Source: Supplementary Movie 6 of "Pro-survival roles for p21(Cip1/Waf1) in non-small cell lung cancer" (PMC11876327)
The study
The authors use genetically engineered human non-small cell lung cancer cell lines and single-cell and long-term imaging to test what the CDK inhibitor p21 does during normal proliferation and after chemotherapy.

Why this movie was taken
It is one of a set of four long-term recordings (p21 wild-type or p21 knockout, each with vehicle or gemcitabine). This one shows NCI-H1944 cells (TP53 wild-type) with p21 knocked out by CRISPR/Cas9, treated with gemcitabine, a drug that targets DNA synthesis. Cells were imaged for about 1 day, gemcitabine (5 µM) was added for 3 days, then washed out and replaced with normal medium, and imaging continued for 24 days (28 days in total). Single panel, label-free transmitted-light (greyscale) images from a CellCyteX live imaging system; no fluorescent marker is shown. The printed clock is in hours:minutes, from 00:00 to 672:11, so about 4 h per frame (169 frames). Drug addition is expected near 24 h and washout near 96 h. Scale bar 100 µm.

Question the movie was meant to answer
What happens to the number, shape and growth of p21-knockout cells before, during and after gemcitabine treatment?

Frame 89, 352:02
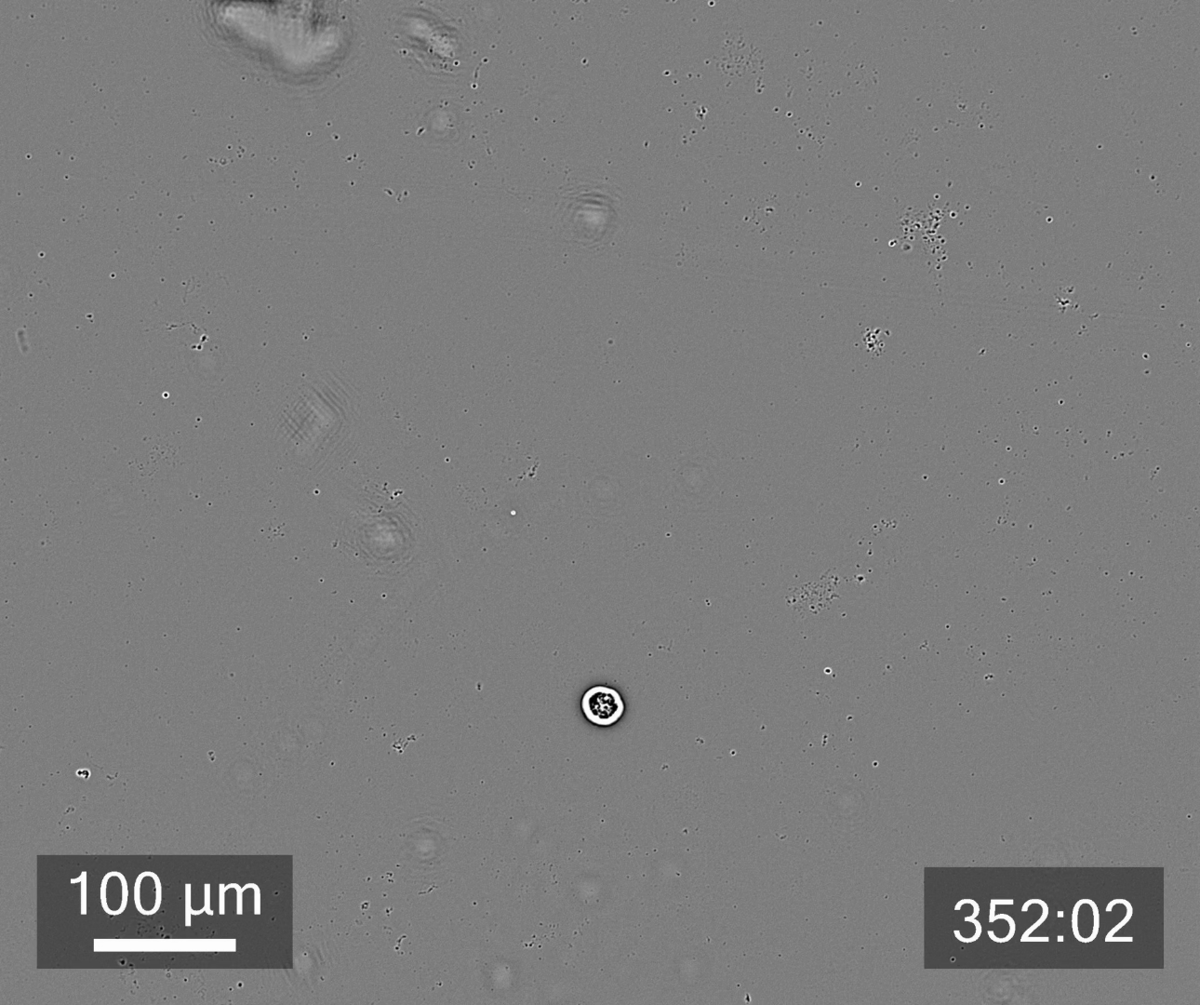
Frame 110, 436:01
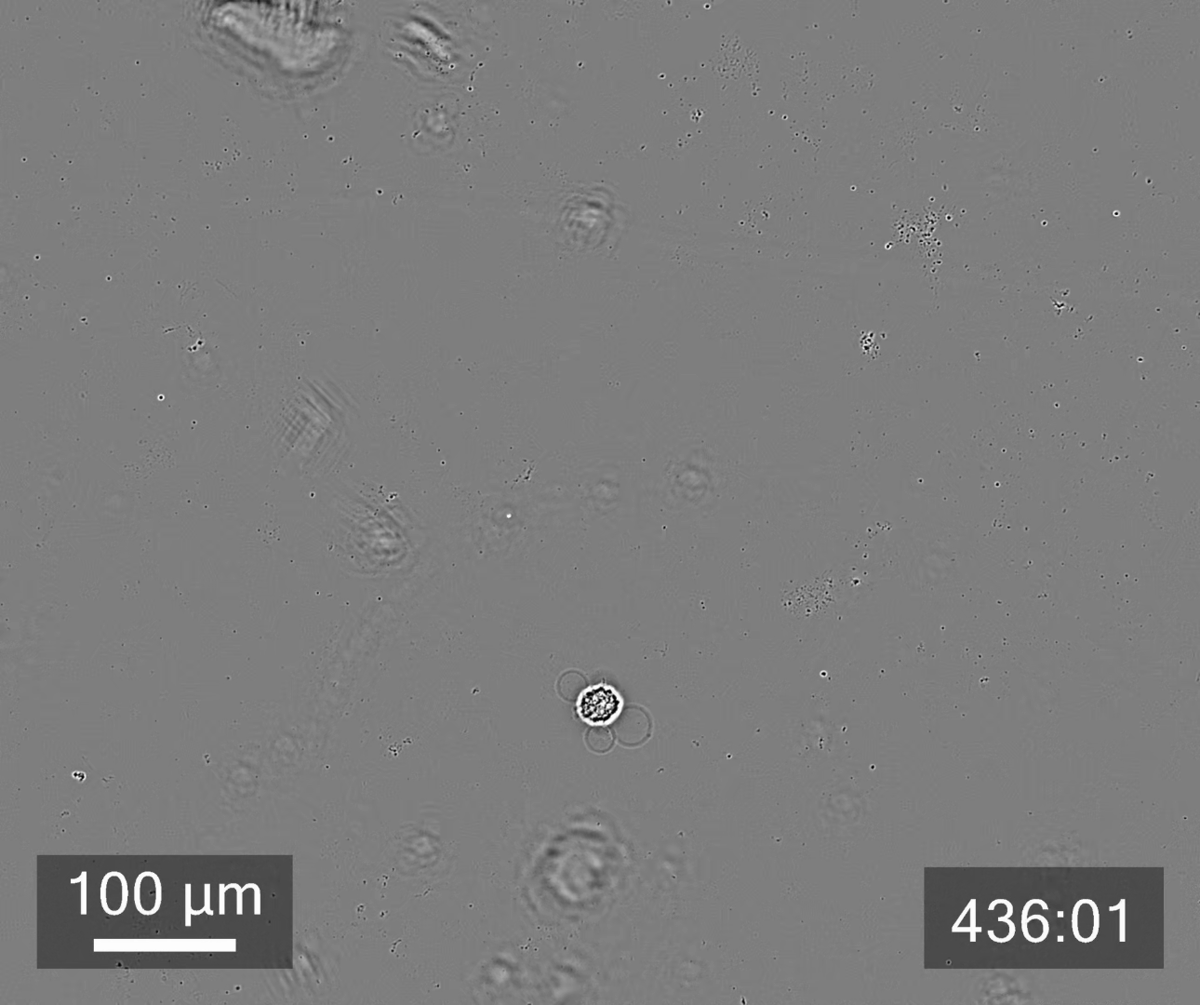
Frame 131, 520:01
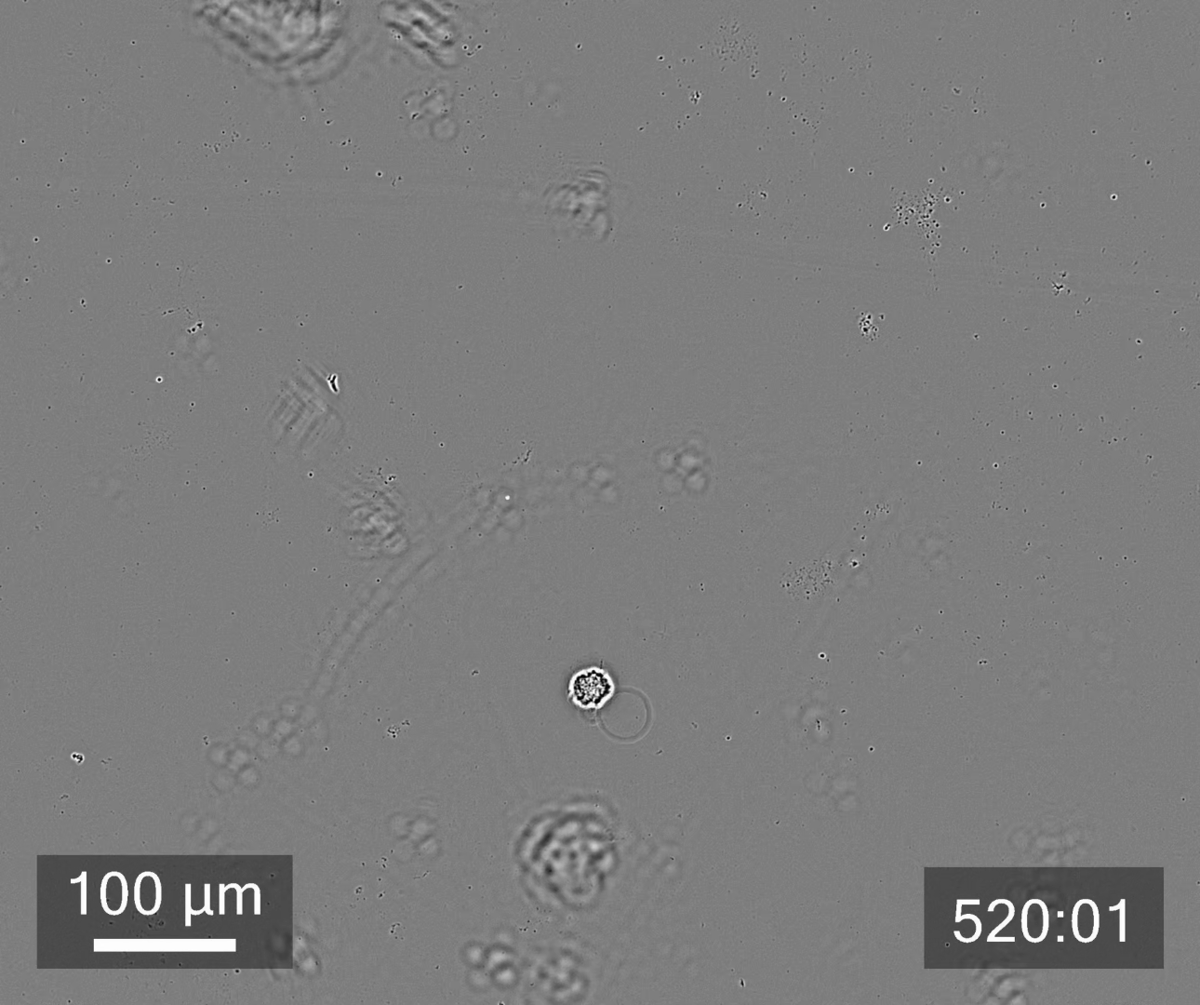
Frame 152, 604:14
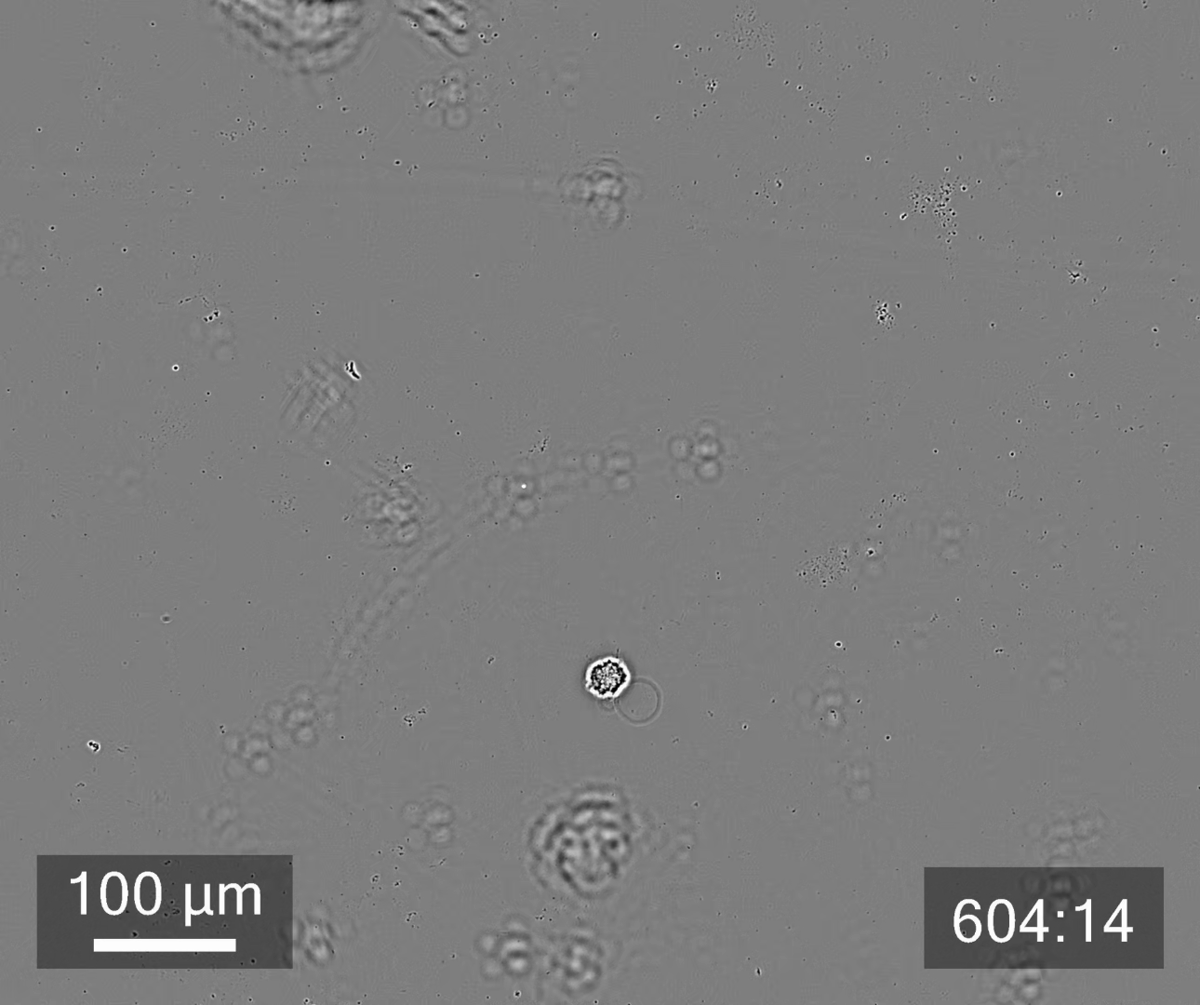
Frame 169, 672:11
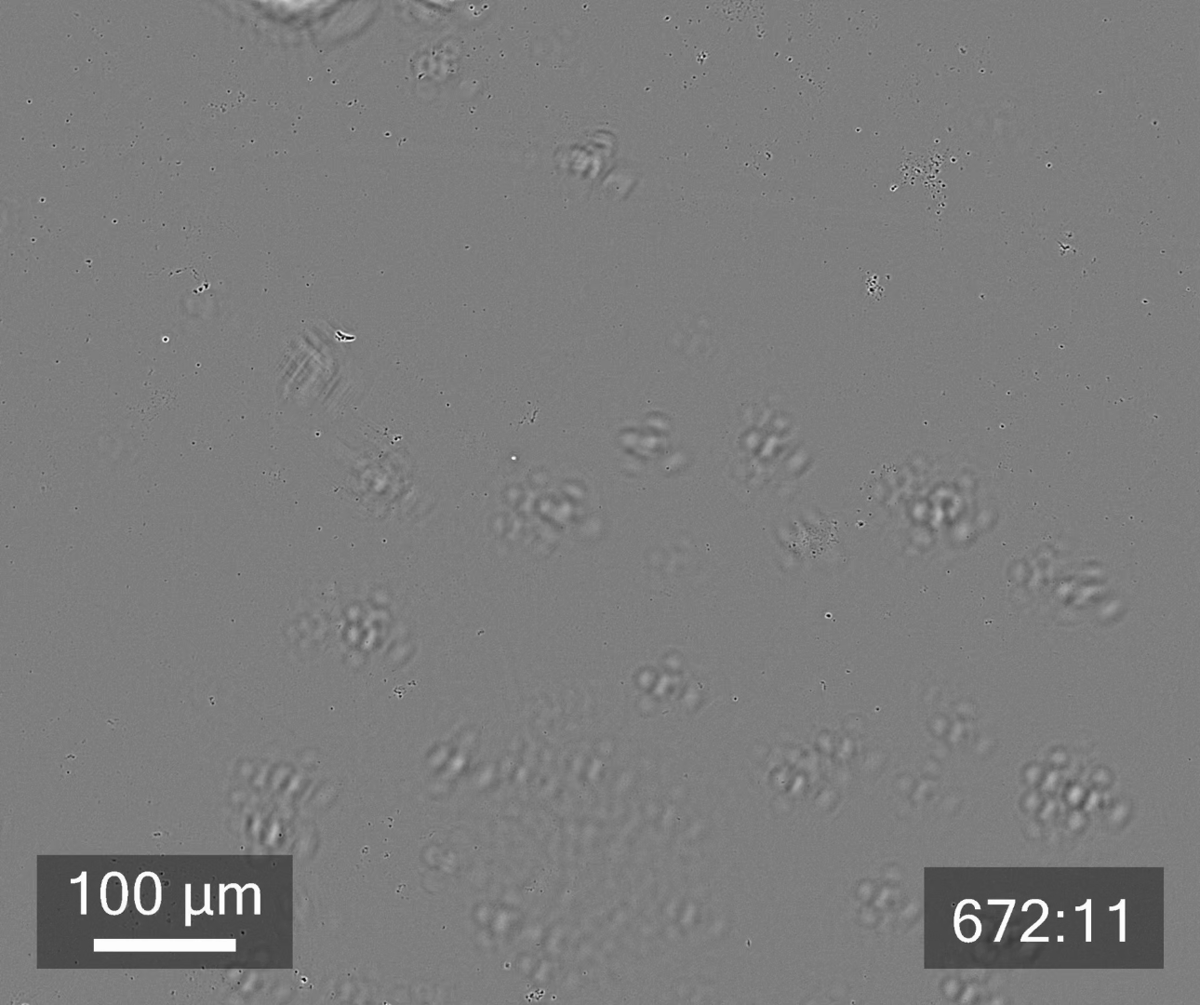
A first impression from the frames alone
Several membrane balloons coarsen into one: small ones shrink while the largest grows. Seen: about four to five small clear balloons ring the body at about 360-384 h. They drop to three around 436-460 h, then to one large plus one tiny balloon at 480-496 h. The largest keeps enlarging until about 516-536 h, stops once it is essentially alone, then slowly deflates. Inference: the balloons may share fluid through the dead body. Laplace pressure is higher in smaller balloons and would drive their contents into the largest. The notes treated shrinkage as independent leakage; the linked order suggests a coupled process plus slow net swelling and later leakage.

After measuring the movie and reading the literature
Dead-cell membrane balloons dwindle to one winner
On three of the four dead cells or clumps in one movie where several clear membrane balloons could be followed, the small balloons vanished and one large balloon remained, but whether fluid passed from small to large was not tested directly.

The decisive test, dye continuity between balloons, cannot be run on these label-free images, and the best available substitute on the reported balloon was negative: A's growth rate is unrelated to its neighbours' losses (r = -0.03). What is secure is the sequence.

After gemcitabine the last p21-knockout cell in this field rounds up and, between about 356 and 360 h, sprouts many clear membrane balloons. Circle fits to the four main ones show that D vanishes by about 430 h, C by about 520 h and B dwindles to a stub, while A grows from 9.9 to 18.4 µm radius, stays flat to about 552 h and then deflates. Three of the four multi-balloon sites followed in this movie, this one included, lose their small balloons and keep a large one. The fourth, a clump perhaps made of several cells, keeps two for over 90 h.

Most growth is not redistribution. In the last corpse total clear volume nearly triples, from 10,400 to 28,200 µm3, before the last two balloons drain, and A takes up at most about 60% of that final loss. That fits net osmotic swelling. As D loses about 2,600 µm3, B gains about 2,300, but the timing link is only suggestive (shift fraction 0.065). It also contradicts the proposed mechanism: B was smaller than D, so equal-tension Laplace pressure would push fluid the other way.

The strongest support for exchange comes from 1 other corpse. Over 24 h the small balloon drains from 20.0k to 0.6k µm3 and the large one rises from 37.4k to 56.2k, leaving the sum unchanged within about 1% between end points and 6% in between. The large one then nearly stops growing. Yet it was already growing at about three quarters of that rate before the small one drained, the window was chosen after seeing the data, and the small-balloon fits are weak. At the third corpse the large balloon did most of its growth before the small ones vanished.

I favour swelling, some exchange, then leak, at about 50%; independent swelling and leakage is close behind (38%). Flow of membrane rather than fluid is not excluded.

The three other movies opened could not test it. Wild-type gemcitabine cells make balloons too, but single or within moving clumps, so nothing here links this to p21. Figs 5 and 6 and the text report survival, confluency and nuclear area, not balloons. The nearest paper opened is a theory of lumen coarsening; ballooning of dying cells is known. New is at most a measured corpse example, after a limited search.

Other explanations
1) Independent fates, each balloon swelling osmotically then leaking on its own schedule (38%). For: A's steady linear growth, no A-versus-others rate link, net volume gain, large balloons growing before small ones drain (3 of 3 vanishing cases), eventual deflation of lone balloons. Against: near-constant sum and plateau after the donor is gone in 1 corpse.
2) Shared membrane rather than shared fluid, membrane being drawn through the body while water comes from the medium (9%). Not separable in transmitted light; total area was not computed.
3) Focus, projection or processing artefact (2%). Against: rings fitted over many consecutive frames and across focal planes, similar course in other corpses.
4) Direct fusion (1% for the later losses): not seen after about frame 95 because B, C and D shrink in place. It may explain the drop from many to four at frames 91-94, which 4-h sampling cannot resolve.

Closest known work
Nearest opened: PMC8445475 (passages), theory of hydro-osmotic coarsening of lumens: small lumens discharge into large by Laplace pressure, with reversed coarsening when pumping or solute differs. Same: winner-takes-all and possible reversal. Differs: lumens between embryonic cells, theory, no dead cells. Left as new: a measured multi-day example of balloons on single corpses reducing to one; exchange itself is not proven.
PMC8293990 (passages): osmotic swelling and blebbing of pyroptotic astrocytes; no exchange between blebs in passages read.
PMC10657445 (opened, no match for balloon, bubble, bleb): its abstract says NINJ1 is activated by swelling.
PMC12697764 (passages): secondary necrosis with apoptotic blebbing; no balloon competition.
PMC12401683 and PMC12779560 (search results only): vesicle stability; ballooning morphology when membrane rupture is reduced.
PMC1564437 (tried from memory) was not in the open collection. Older hepatocyte work on blebs merging into one terminal bleb is recalled only; one search did not find it.

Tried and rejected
First circle tracker lost C and D because of mis-set seeds; repeated. First fit of the second and third corpses lost the large balloon at (955,652); refitted, still poor at its frames 50 and 56. A against summed losses: no link (r = -0.03). B against D: suggestive, shift fraction 0.065. WT gemcitabine sites moved too much for fixed windows. Sites (344,873), (850,530) and (160,460) each showed one main balloon and were looked at but not measured. One paper was not in the open collection.

